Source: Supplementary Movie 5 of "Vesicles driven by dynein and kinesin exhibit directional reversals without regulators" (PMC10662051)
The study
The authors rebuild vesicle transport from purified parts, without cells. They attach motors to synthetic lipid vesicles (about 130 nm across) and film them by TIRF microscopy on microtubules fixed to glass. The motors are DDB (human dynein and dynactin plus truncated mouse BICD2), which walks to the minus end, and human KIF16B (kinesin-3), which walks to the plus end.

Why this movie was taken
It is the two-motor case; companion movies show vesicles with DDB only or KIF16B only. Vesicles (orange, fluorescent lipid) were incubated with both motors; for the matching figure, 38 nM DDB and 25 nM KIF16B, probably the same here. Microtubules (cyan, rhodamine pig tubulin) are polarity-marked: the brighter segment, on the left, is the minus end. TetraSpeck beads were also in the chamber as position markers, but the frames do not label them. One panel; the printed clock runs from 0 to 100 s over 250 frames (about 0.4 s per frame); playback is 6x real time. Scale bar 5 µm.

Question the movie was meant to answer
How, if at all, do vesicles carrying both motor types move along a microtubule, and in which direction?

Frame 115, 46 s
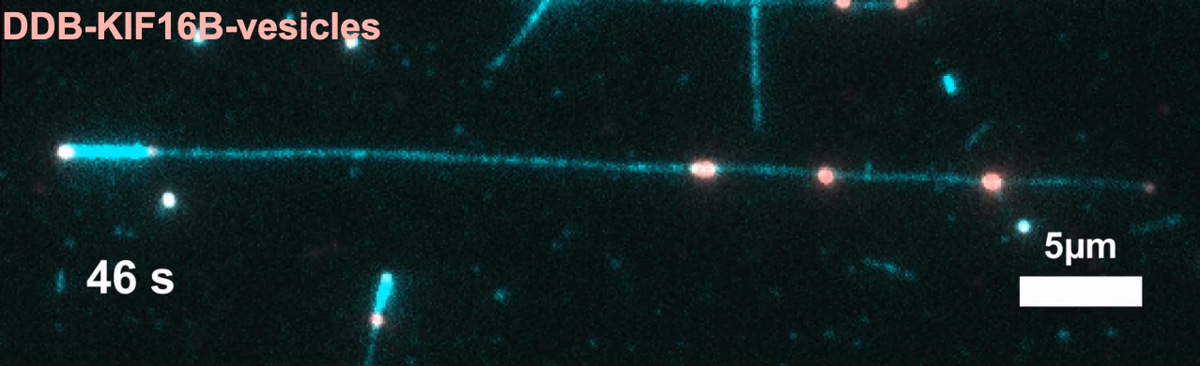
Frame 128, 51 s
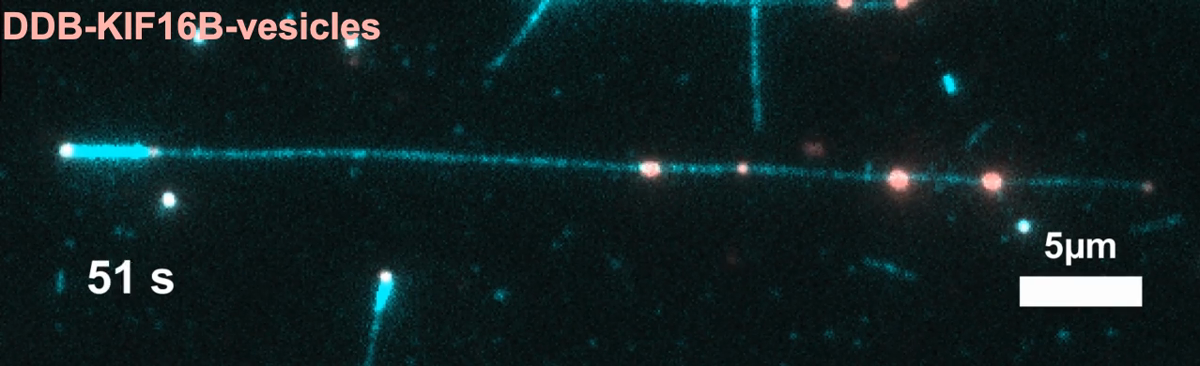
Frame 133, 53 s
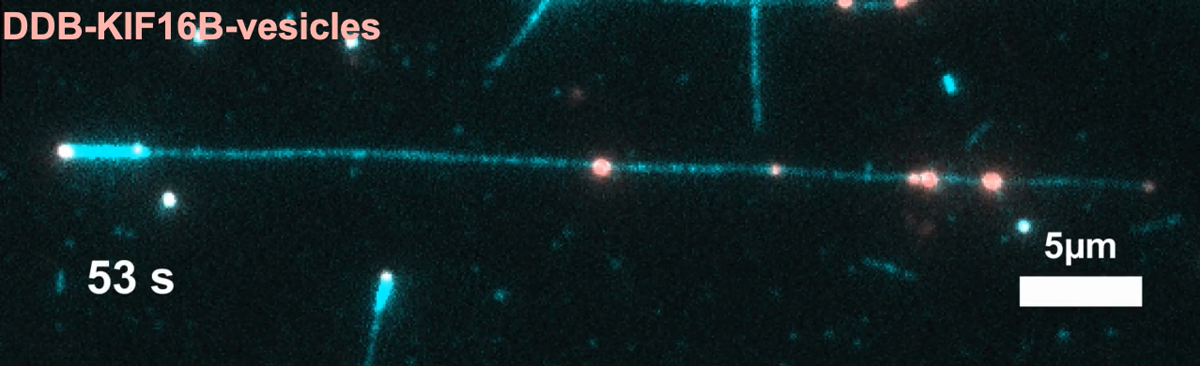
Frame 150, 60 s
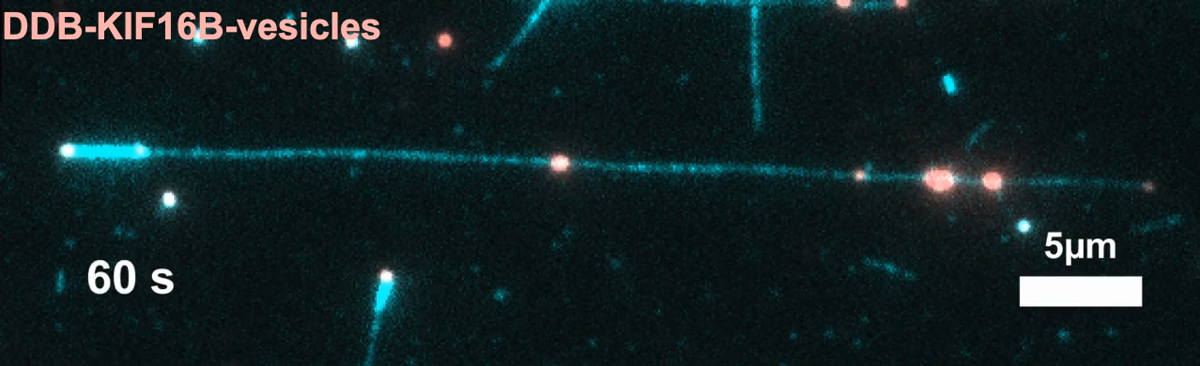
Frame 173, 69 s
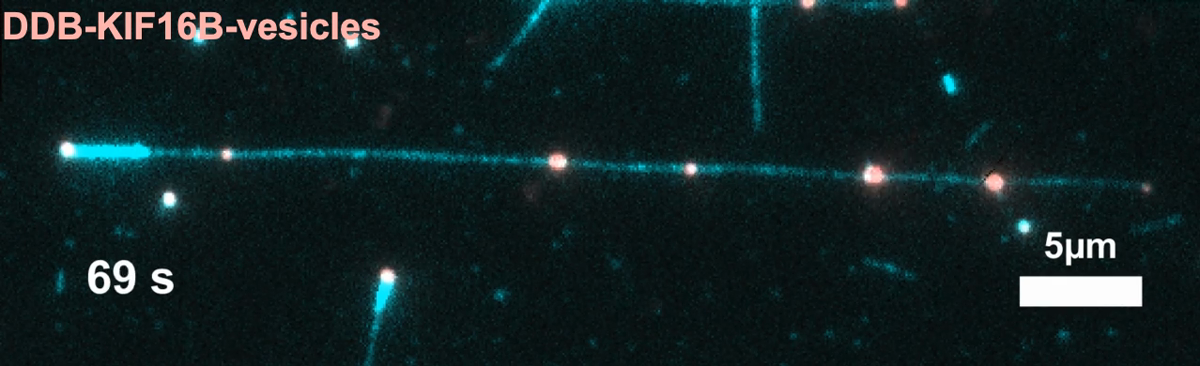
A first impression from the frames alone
Vesicles with no regulators reverse direction on one lattice, in both senses. Seen: the pair's follower goes plus-ward, stalls over 4 s, then runs minus-ward at about 1 µm/s. The former leader turns minus-ward at 66 s. One bright vesicle turns plus-ward at 77-80 s. Established: DDB and KIF16B walk in opposite directions on a polar lattice. Inference: each reversing vesicle keeps both teams usable, and motor binding and release are enough to switch cargo with no adaptor signalling. Identity at 77 s is ambiguous, but the turn itself is seen after the vesicles separate.

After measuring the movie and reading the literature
Two-motor vesicles turn around both ways
In this movie three artificial vesicles prepared with motors for both directions paused and then ran back the other way along one microtubule, four turns in all and in both senses, which is the result the source paper was written to report.

Three vesicles in this movie turn around on one polarity-marked microtubule, four times in all, three plus-to-minus and one minus-to-plus, out of about 11 mobile spots counted by eye. The follower of the bright pair runs plus-ward at 0.58 µm/s, stalls about 5 s and leaves minus-ward at -1.12 µm/s. The leader hesitates near x 943-975 and then runs 14.5 µm back at about -2 µm/s. The vesicle paused at x about 550 is crossed by the returning leader and at frames 194-195 sets off plus-ward at 0.73 µm/s for 7.3 µm. A small dim vesicle, not in the first reader's list, also turns minus-ward after a pause in frames 145-208.

Identity at 77 s rests on motion alone. One vesicle stays at the paused position in frames 192-193 while the other keeps its minus-ward speed, so passing is the simplest reading. Brightness, colour and lateral offset cannot decide it. A swap would still leave one reversal.

Controls agree, with one movie per condition. No real multi-micrometre turn was found in the DDB-only or KIF16B-only movie, and one was found in the second two-motor movie. Against this, the paper itself scores about 8% (by eye) of DDB-only tracks as reversals and attributes them to diffusion.

What is seen is the turning. What is untested here is the cause. Motors are unlabelled, so their joint presence comes from the paper's dual-colour assays: KIF16B on all reversing vesicles, DDB on 17 of 20. 'No regulators' means no added switching factor; truncated BICD2 is an active adaptor (established knowledge).

None of this is new. It is the paper's title, and Fig. 2d is a kymograph of this movie with arrowheads on three of the turning vesicles; the 77-80 s turn is drawn but unmarked. Figs 3-6 and Supplementary Figs 3-5 count, control and model the effect. Of 145 reversals 81% follow a pause, and the model misses the longer reversal pauses. The nearest other paper opened, on purified phagosomes in a trap, reached the same stochastic picture.

I also asked whether contact with a passing vesicle releases paused ones. By hand 4 of 8 contacts did (p = 0.026), but this fades with a longer window (p = 0.13), only 1 of the 4 exits changed direction, and an automatic version failed on the main movie and gave a similar small excess in the DDB-only control. I do not claim it.

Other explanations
1. Identity swap. Excluded for the follower's turn 1 (both bright vesicles resolved). For the leader, two small spots overlap it at frames 146-156, but the bright spot itself stays and then turns. For frames 189-194 a bounce would need the arriving vesicle to stop at the paused one's position while that one left at the arriving one's speed; about 10%. It would still be a reversal, by the arriving vesicle.

2. DDB diffusion. Real in the paper's DDB-only data but too small for directed 7-14 µm runs; about 2%.

3. Drift. Immobile spots stay put (x about 995; x about 232 after frame 167); under 1%.

4. Track change to another filament. One marked filament, turns at different places; about 2%.

5. Contact with a neighbour triggers the turn. Possible for 2 of 4 reversals (leader beside the immobile spot, turn at frame 194 just after a crossing); not for the small vesicle at frame 208, and unlikely for follower turn 1, 1.2 µm from its neighbour. See novel_case.

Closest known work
PMC10662051 (source, opened): same movie, same observation, same interpretation. Nothing is left as new in the finding.

PMC5954897 (opened): purified Dictyostelium phagosomes in an optical trap reverse rapidly, with motor choice described as a stochastic coin toss. Same idea; differs in native cargo with native motors, under load.

PMC11130734 (search abstract only): isolated phagosomes move both ways in vitro, with bias set by motor sets.

PMC5482975 (search abstract only): vesicles in cells get round obstacles by 3D motion; not about opposing motors on reconstituted vesicles.

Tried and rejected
Brightness, colour and lateral offset as identity tags: not decisive. The linker swaps identities at crossings in the main movie, so its 5 two-way tracks were not used as a reversal count; its one DDB hit is an immobile spot. The dim vesicle leaving minus-ward at frames 154-156 was not counted, because two small spots overlap the leader and one detaches. Encounter-triggered release: window-dependent by hand, uninformative by machine, and not specific to two-motor vesicles. A first kymograph run failed on memory and one crop missed the track.

